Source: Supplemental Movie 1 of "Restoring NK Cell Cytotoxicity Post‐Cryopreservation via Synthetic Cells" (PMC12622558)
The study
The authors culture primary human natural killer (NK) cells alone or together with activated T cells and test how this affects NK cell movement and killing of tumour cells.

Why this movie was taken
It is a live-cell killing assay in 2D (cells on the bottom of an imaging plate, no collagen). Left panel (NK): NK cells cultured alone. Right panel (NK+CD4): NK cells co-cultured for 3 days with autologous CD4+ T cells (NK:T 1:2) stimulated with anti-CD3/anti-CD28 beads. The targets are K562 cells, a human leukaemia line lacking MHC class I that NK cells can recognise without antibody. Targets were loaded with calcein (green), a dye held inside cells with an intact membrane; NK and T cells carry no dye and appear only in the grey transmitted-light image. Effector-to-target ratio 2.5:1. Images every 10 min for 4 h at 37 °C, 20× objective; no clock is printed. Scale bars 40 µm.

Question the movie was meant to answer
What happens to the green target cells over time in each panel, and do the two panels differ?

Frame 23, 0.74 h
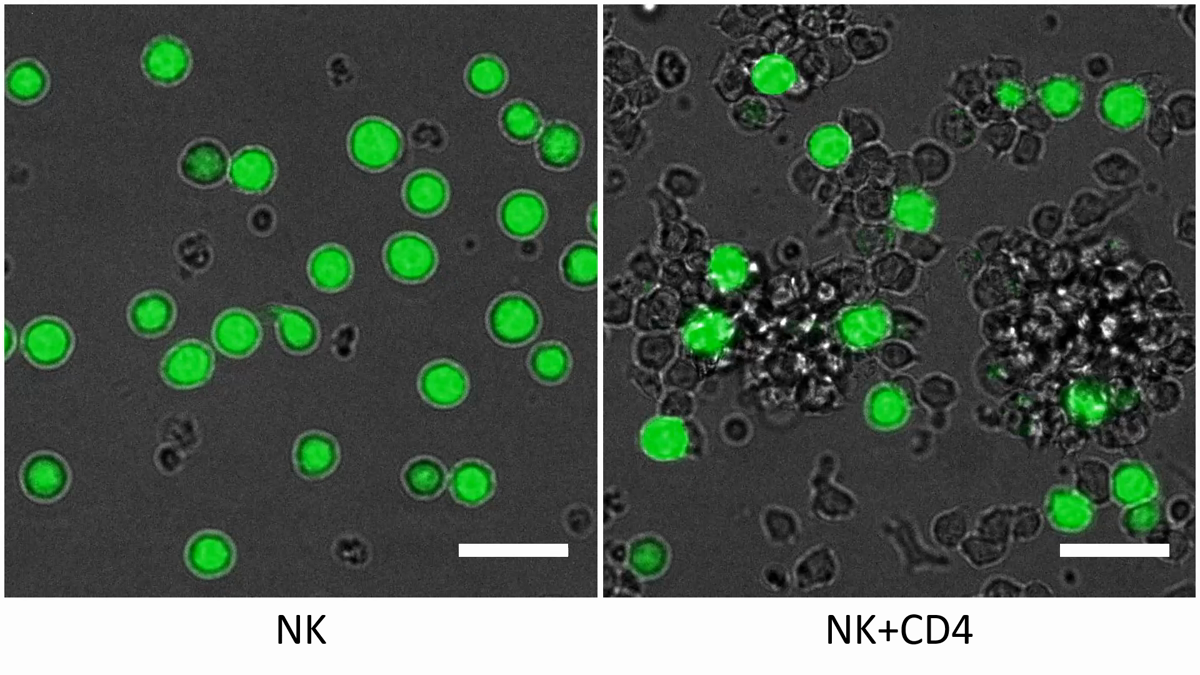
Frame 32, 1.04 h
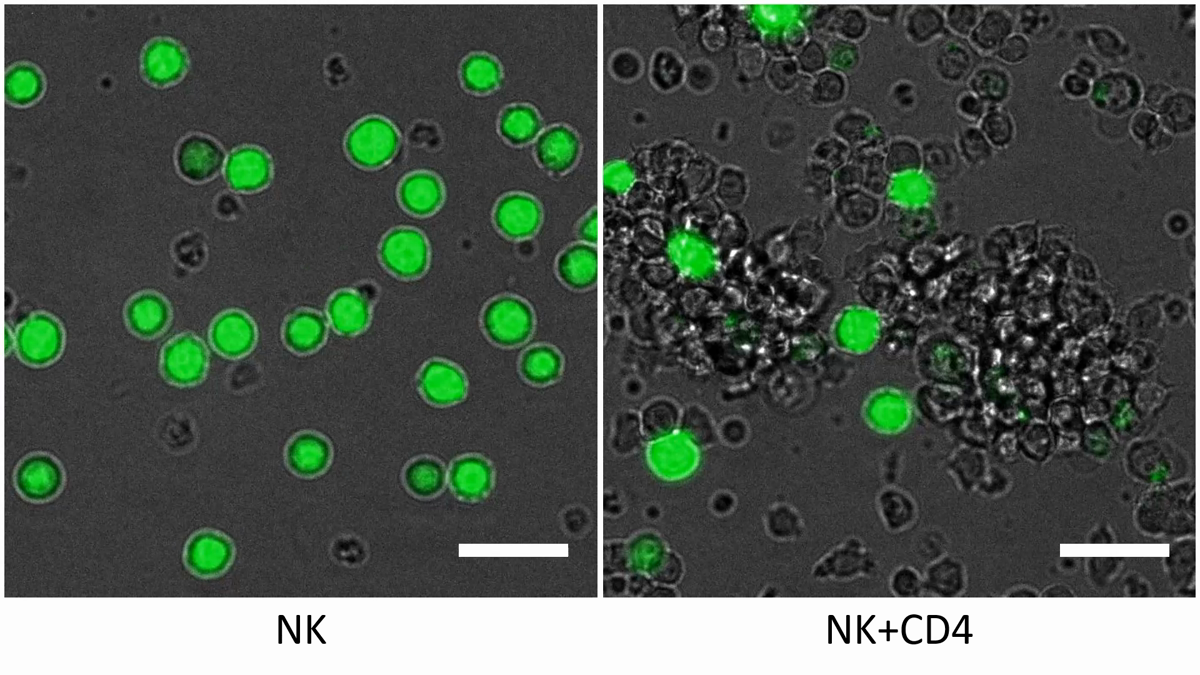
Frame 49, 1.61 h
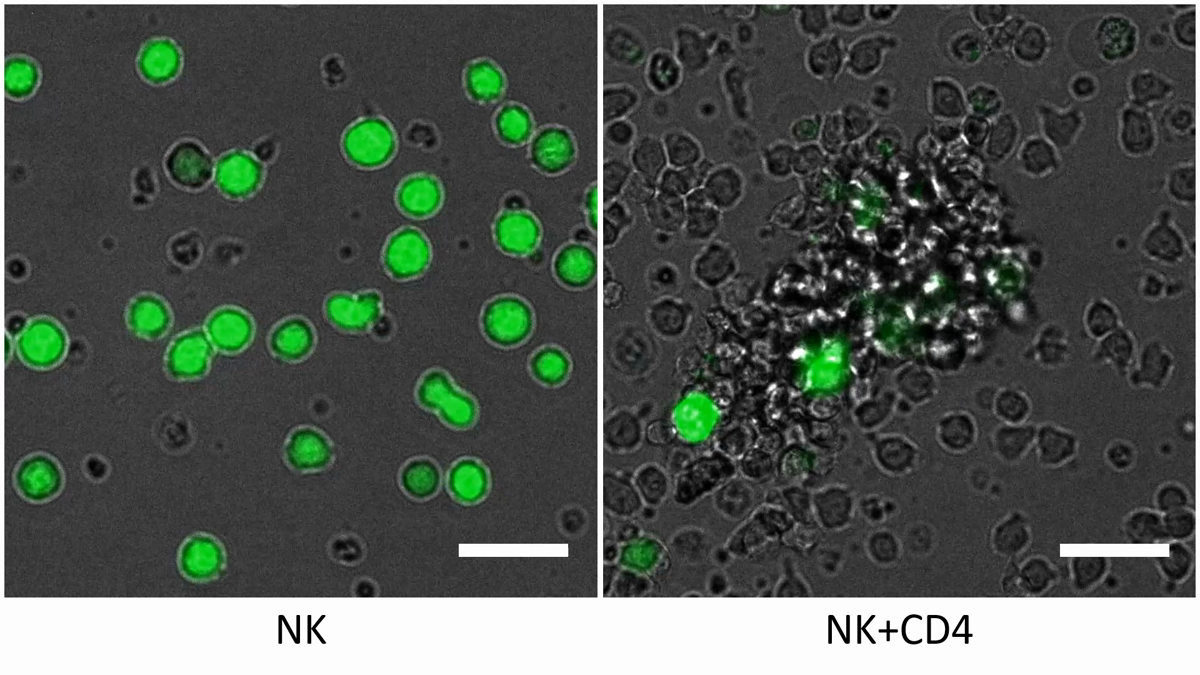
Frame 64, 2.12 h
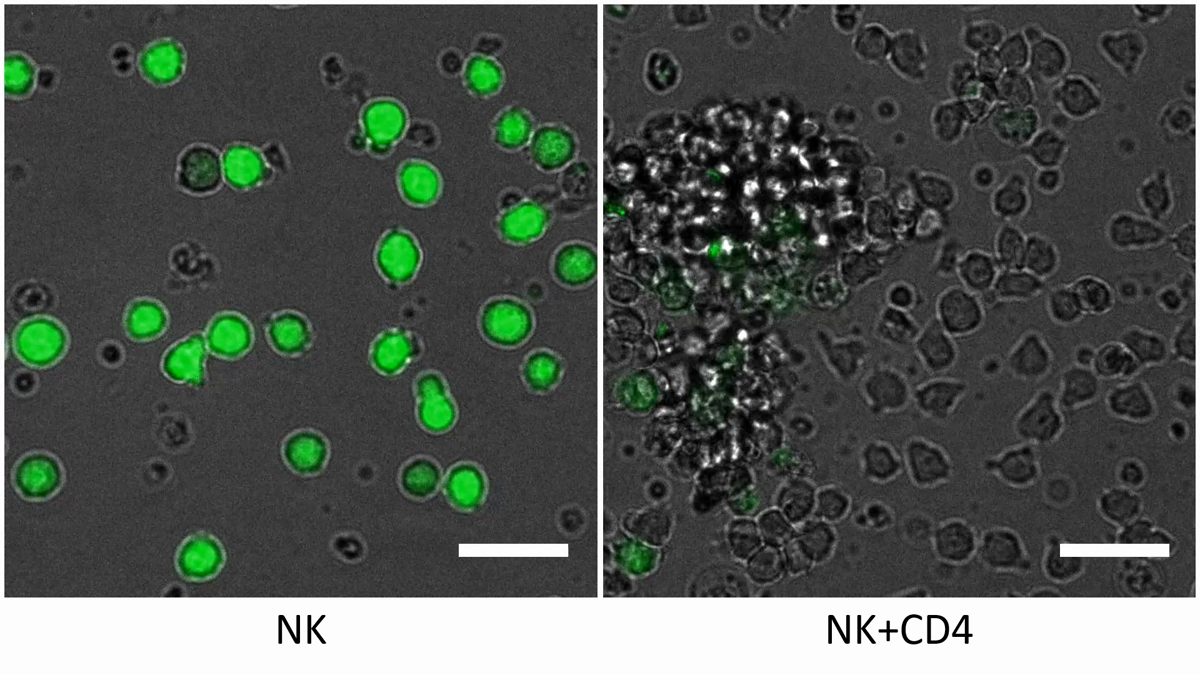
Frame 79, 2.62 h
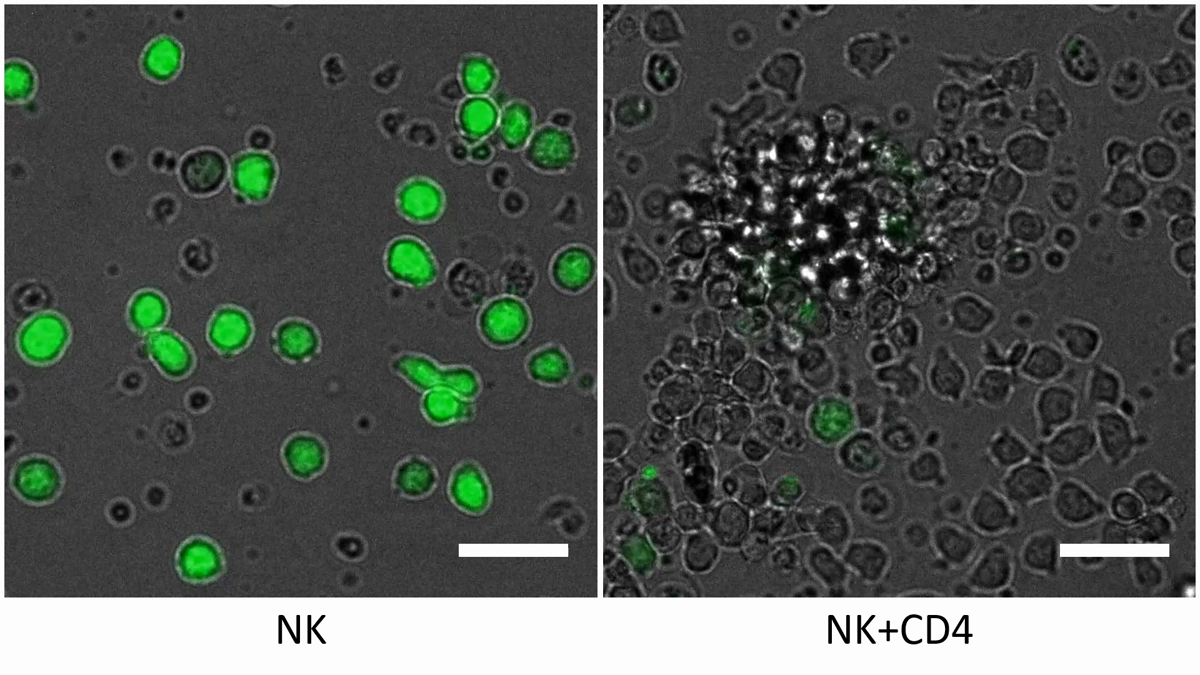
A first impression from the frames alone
A target travels with an undyed body attached, often on its leading side: possible towing by an NK cell. Frames: this target moves fairly steadily from about 1 h to 2.4 h. I estimate a net path of some tens of µm against the 40 µm bar, after comparing with nearly stationary neighbours. A small undyed body is attached in many of these images, often on the side it moves toward. The target bends toward that body, keeps its calcein and finally meets another target. Known: K562 cells are loosely adherent and usually crawl little, whereas NK cells crawl and can hold targets. Inference: the NK cell may drag a still-intact target. This would make the attachment mechanical rather than immediately lytic, and would bring targets together. The target could instead be crawling itself, with the body passively stuck to it.

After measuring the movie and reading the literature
One leukaemia cell moves once another cell attaches
One still-intact leukaemia cell that had barely moved for 50 minutes began stop-start travel when a small undyed cell, probably a natural killer cell, touched it, and ended about 65 µm away against another target; towing is possible but untested, and it was the only one of seven such contacts in this panel followed by large movement.

K562 cells are loosely attached and mostly stay where they settle; NK cells crawl. The question is whether one target in the NK-alone panel was towed. The tests that would decide this (labelled NK cells, fast imaging, target-only wells) are not available, and the tests that could be run do not support a general rule.

What is seen, in one target: the file holds about 25 real exposures, 10 min apart. With field drift removed, the target moves 1-3.5 µm per interval for the first hour. A free undyed body comes near at 50 min and touches it at 60 min; the next step is 15 µm. By 160 min it has gone 65 µm net along 114 µm, calcein still bright, and lies against another target. Of 28 tracks in the panel, 22 never leave a 10 µm radius. The travel is stop-start, with reversals, and the body changes side.

In this target the body's side predicts the next step: mean cosine 0.67 over 8 hand-marked, unblinded steps, 0.55 when two unclear positions are filled in, 0.50 by automatic detection. It does not predict the step just made (0.14). That would suit pulling.

What speaks against it: over all contacted targets, bearing predicts nothing (0.08, 169 steps), and a second traveller gives 0.09. Of seven targets here with a clean first contact, only this one then moved fast; over four panels it is 2 of 18. Contacted steps are more often large in this panel (18 vs 6%), but after matching for time the interval includes zero, and without the two travellers the effect is gone. In Movies 2 and 3 a modest association survives time-matching in three of three panels, yet crowded or dying targets may explain it.

Rivals stay open. The traveller bends like a dumbbell, and a neighbour elongates and shifts with little visible contact, so the target may move itself. Dead remnants also wander without an obvious carrier, so drift or unseen cells are possible. I give NK-driven displacement of this one target 0.5. That the body is an NK cell, that it pulls, that contact is non-lytic and that targets are gathered by it are all untested.

The source paper does not report it; Figures 1d-g show only fluorescence stills and death curves. The idea is in print: PMC3945532 notes, data not shown, that NK cells occasionally dragged targets after conjugation, and shows NK cells circling targets. What remains is one measured candidate in another target cell type.

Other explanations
1) The target moves itself, by bending, blebbing or amoeboid crawling, perhaps provoked by contact; 0.33. FOR: dumbbell shape at exposure 11; a neighbour elongates and makes steps to about 7 µm with little or no body detected (target 20); 11 free steps >4 µm were listed in this panel. AGAINST: stillness before contact.
2) Passive drift, local flow, or pushing by unseen cells; 0.14. FOR: dye-free dead remnants shift by tens of µm without an obvious carrier (identities uncertain). AGAINST: 22 of 28 tracks stay within 10 µm.
3) Tracking, identity or stage artefact; 0.03: the cell can be followed by eye in every exposure; only the last step depends on hand placement in a touching group.
4) The body is a bleb or debris: unlikely at onset, when it was separate first; possible in the second traveller, whose bodies are faintly green.

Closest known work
NEAREST: PMC3945532 (opened; resting vs IL-2-activated human NK cells with HEK293T targets in microwells). It says that during attachment, particularly for activated NK cells, they occasionally dragged target cells along after conjugation ended (data not shown), that some moved at considerable speed while conjugated, and it documents 'motile scanning' around the target. SAME: human NK cell, displaced target, body changing side. DIFFERS / LEFT AS NEW: only one measured before-and-after trajectory of a calcein-bright K562 cell with NK cells for which no IL-2 is stated. The idea of dragging is not new.
PMC6650390 and PMC2980494 (opened by keyword): no passage on dragging found. PMC1828617 and PMC8410835 (abstracts only): repeated contacts, not displacement.

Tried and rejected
Stage drift as the cause (removed; still 65 µm). Repeated frames (found; only true exposures used). 'The body leads' as a general rule: rejected. 'Contact raises speed' in this panel: not significant after time-stratifying, absent without the two travellers; my earlier unstratified interval (4-23 points) overstated it. Contact onset as a trigger: 1 of 7. Dead remnants as proof of hauling: they move without a visible carrier. Right panel: too crowded. LIMITS: 'contact' is dark area near the rim; touching cells split badly; dying and blebbing targets confound.

